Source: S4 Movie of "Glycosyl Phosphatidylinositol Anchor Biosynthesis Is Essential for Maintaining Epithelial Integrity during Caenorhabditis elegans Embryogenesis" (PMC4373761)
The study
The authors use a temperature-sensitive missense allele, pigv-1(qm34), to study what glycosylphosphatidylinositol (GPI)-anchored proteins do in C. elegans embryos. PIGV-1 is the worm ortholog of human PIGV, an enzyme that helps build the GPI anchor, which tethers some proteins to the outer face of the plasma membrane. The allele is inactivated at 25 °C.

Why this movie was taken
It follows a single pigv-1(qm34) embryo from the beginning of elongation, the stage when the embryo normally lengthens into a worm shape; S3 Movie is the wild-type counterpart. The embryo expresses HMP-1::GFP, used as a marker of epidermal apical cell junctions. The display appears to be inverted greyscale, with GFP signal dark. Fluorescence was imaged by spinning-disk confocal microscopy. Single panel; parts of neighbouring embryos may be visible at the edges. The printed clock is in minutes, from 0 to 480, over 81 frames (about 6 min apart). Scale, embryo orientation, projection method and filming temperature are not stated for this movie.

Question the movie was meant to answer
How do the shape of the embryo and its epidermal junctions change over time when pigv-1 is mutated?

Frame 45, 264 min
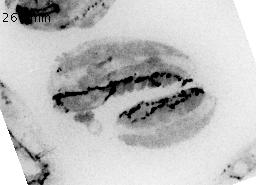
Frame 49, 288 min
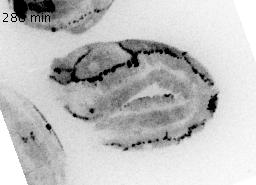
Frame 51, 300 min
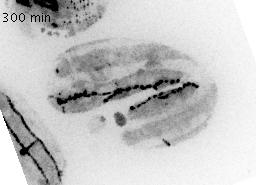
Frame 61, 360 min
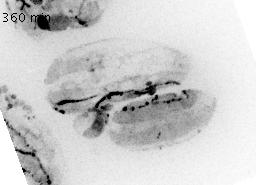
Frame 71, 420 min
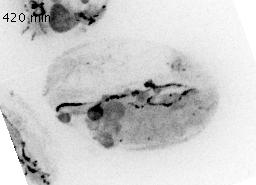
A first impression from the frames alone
The dorsal trunk loses its diffuse HMP-1::GFP signal as a territory, and the head follows later. Seen: by 342-366 min the mid-trunk dorsal surface is very pale while the dorsal head keeps a grey patch with a fairly abrupt rear edge. The head patch fades only around 396-420 min, and the posterior body stays grey throughout. Known: most dorsal epidermal cells fuse into a syncytium, while some head epidermal cells keep separate borders for longer. Inference: the step may follow a cell boundary, since it lies roughly where a transverse dorsal border was seen at 96-120 min. One compartment may have leaked or died first, with its neighbour failing about an hour later. The grey posterior is a puzzle if a single syncytium had lysed, unless that signal comes from other tissues or the body has tilted.

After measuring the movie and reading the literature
Dying mutant embryo's trunk skin fades before head
In one mutant worm embryo that has already ruptured and stopped growing, the faint glow on the back of the trunk disappears up to a sharp line near a cell border, and the back of the head fades up to about half an hour later, while the rear of the body stays bright.

The key tests cannot be run: no z-stack, DIC, dye, hyp6/hyp7 marker or second embryo. The cause is therefore untested, and everything below is one embryo.

What is seen is real. The dorsal trunk fades to background by about 366 min while the dorsal head keeps a grey patch with a sharp rear edge. The edge stays at x 103-113 in 18 of 19 frames from 312 to 420 min; a wider search found it in 12 of 17, because a bright spot competes early on. The posterior arm stays bright, so bleaching or display change is not the reason.

Two parts of the note need correcting. The lag is 6-30 minutes at half-loss, not an hour: trunk regions reach it at 330-354 min and the head at 360. The head's main drop occurs in one frame, with the trunk's last drop, and survives correction for overall brightness. And the change does not begin at 324 min: the trunk-to-head ratio falls from about 1.1 at 240 min to 0.8 at 270 and 0.5 at 312-330, and an edge near the same place is visible from 192 min.

The suggested cell border is plausible but unproven. The edge lies above an oblique seam-cell border, a transverse dorsal border met a seam border at 120 min, and puncta mark the area at 192-276 min. However, rows between the dorsal patch and the seam show no matching step, and I did not track the border continuously. Hyp6/hyp7 is inference. Dorsal hyp7 cells fuse by the twofold stage in wild type, and healthy wild-type epidermis also shows sharp brightness compartments.

One compartment leaking all at once fits poorly. The lateral trunk strip outlasts the dorsal trunk, the posterior stays grey, and the arm and ventral blobs gain about three quarters of what the dorsal and head regions lose, with the total down only about 11%. Displacement or rolling in depth remains a serious rival, although in-plane shifts were negligible at the head's drop.

The setting is probably terminal: ventral blobs appear from about 228-240 min and pose flips largely stop near 300 min. The source paper already says this embryo ruptures anteriorly and arrests. The passages and the figures viewed (Figs 1, 4, 5, S3, S6) do not report the ordered fade, and searches found no description of it. Rupture after arrest is known in other mutants. What remains new is a small detail of how one ruptured embryo ends.

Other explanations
1. Tilt, roll or retreat of the dorsal body out of the imaged volume, with contents pushed ventrally and posteriorly (about 33%). FOR: near-conserved total, arm stripe filling in, head drop in one frame, pose shift at 384 min. AGAINST: the edge does not move for over an hour, in-plane shift is 0.4 px or less at the head drop, and the trunk loss is graded. In-plane stability cannot exclude a shift in z.
2. Whole-hyp7 lysis, then hyp6 lysis (about 7%). FOR: sharp edge. AGAINST: the lateral strip outlasts the dorsal trunk by about 20 min or more, the posterior is kept, trunk half-times are staggered 330-354 min.
3. Normal late decline plus ordinary differences in brightness between epidermal cells (about 9%). FOR: wild type shows sharp-edged compartments, and an edge near the same x predates the fade. AGAINST: the trunk reaches background while the arm does not.
4. Bleaching or display change (about 1%): contradicted by steady arm and background.

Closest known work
PMC4373761 (opened, passages): nearest; same embryo. It reports rupture, arrest and leakage. Left as new: only the later, ordered fade of diffuse signal with a fixed edge, in 1 embryo.
PMC5769628 (opened, passages): noah-1/2 embryos arrest at 3-fold and rupture, with damaged regions growing first. Same end state; passages read do not describe territorial loss of diffuse reporter.
PMC5612239 (opened, passages): 17 dorsal hyp7 precursors merge by the twofold stage in wild type; supports treating the dorsal trunk as one syncytium, nothing on lysis.
PMC12772960 (opened, passages): 23 embryonic fusions create hyp7 before hatching; no passage returned on hyp6.
PMC4395870 and PMC13015541 (not opened, search abstracts only): fbn-1 anterior epidermal deformation; epidermal rupture after lgl-1/pac-1 loss.

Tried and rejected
Bleaching or rescaling: rejected by steady arm and background. Hour-long lag: rejected by half-times. Frame-60 brightness as the cause of the head drop: rejected, since it persists after division by arm signal. In-plane shift as its cause: rejected for 354-360 min only. A step that first appears at 324 min: not supported, as an edge and a falling ratio are earlier. Clean whole-syncytium lysis: disfavoured. Wild-type 'empty patch' comparison: uninformative, wild-type patches of about 800-4300 px overlap the mutant's late 1300-3500. Neighbouring embryos: too cropped and moving. An edge count given in my first draft (11 of 13) was wrong; the recount is 12 of 13.

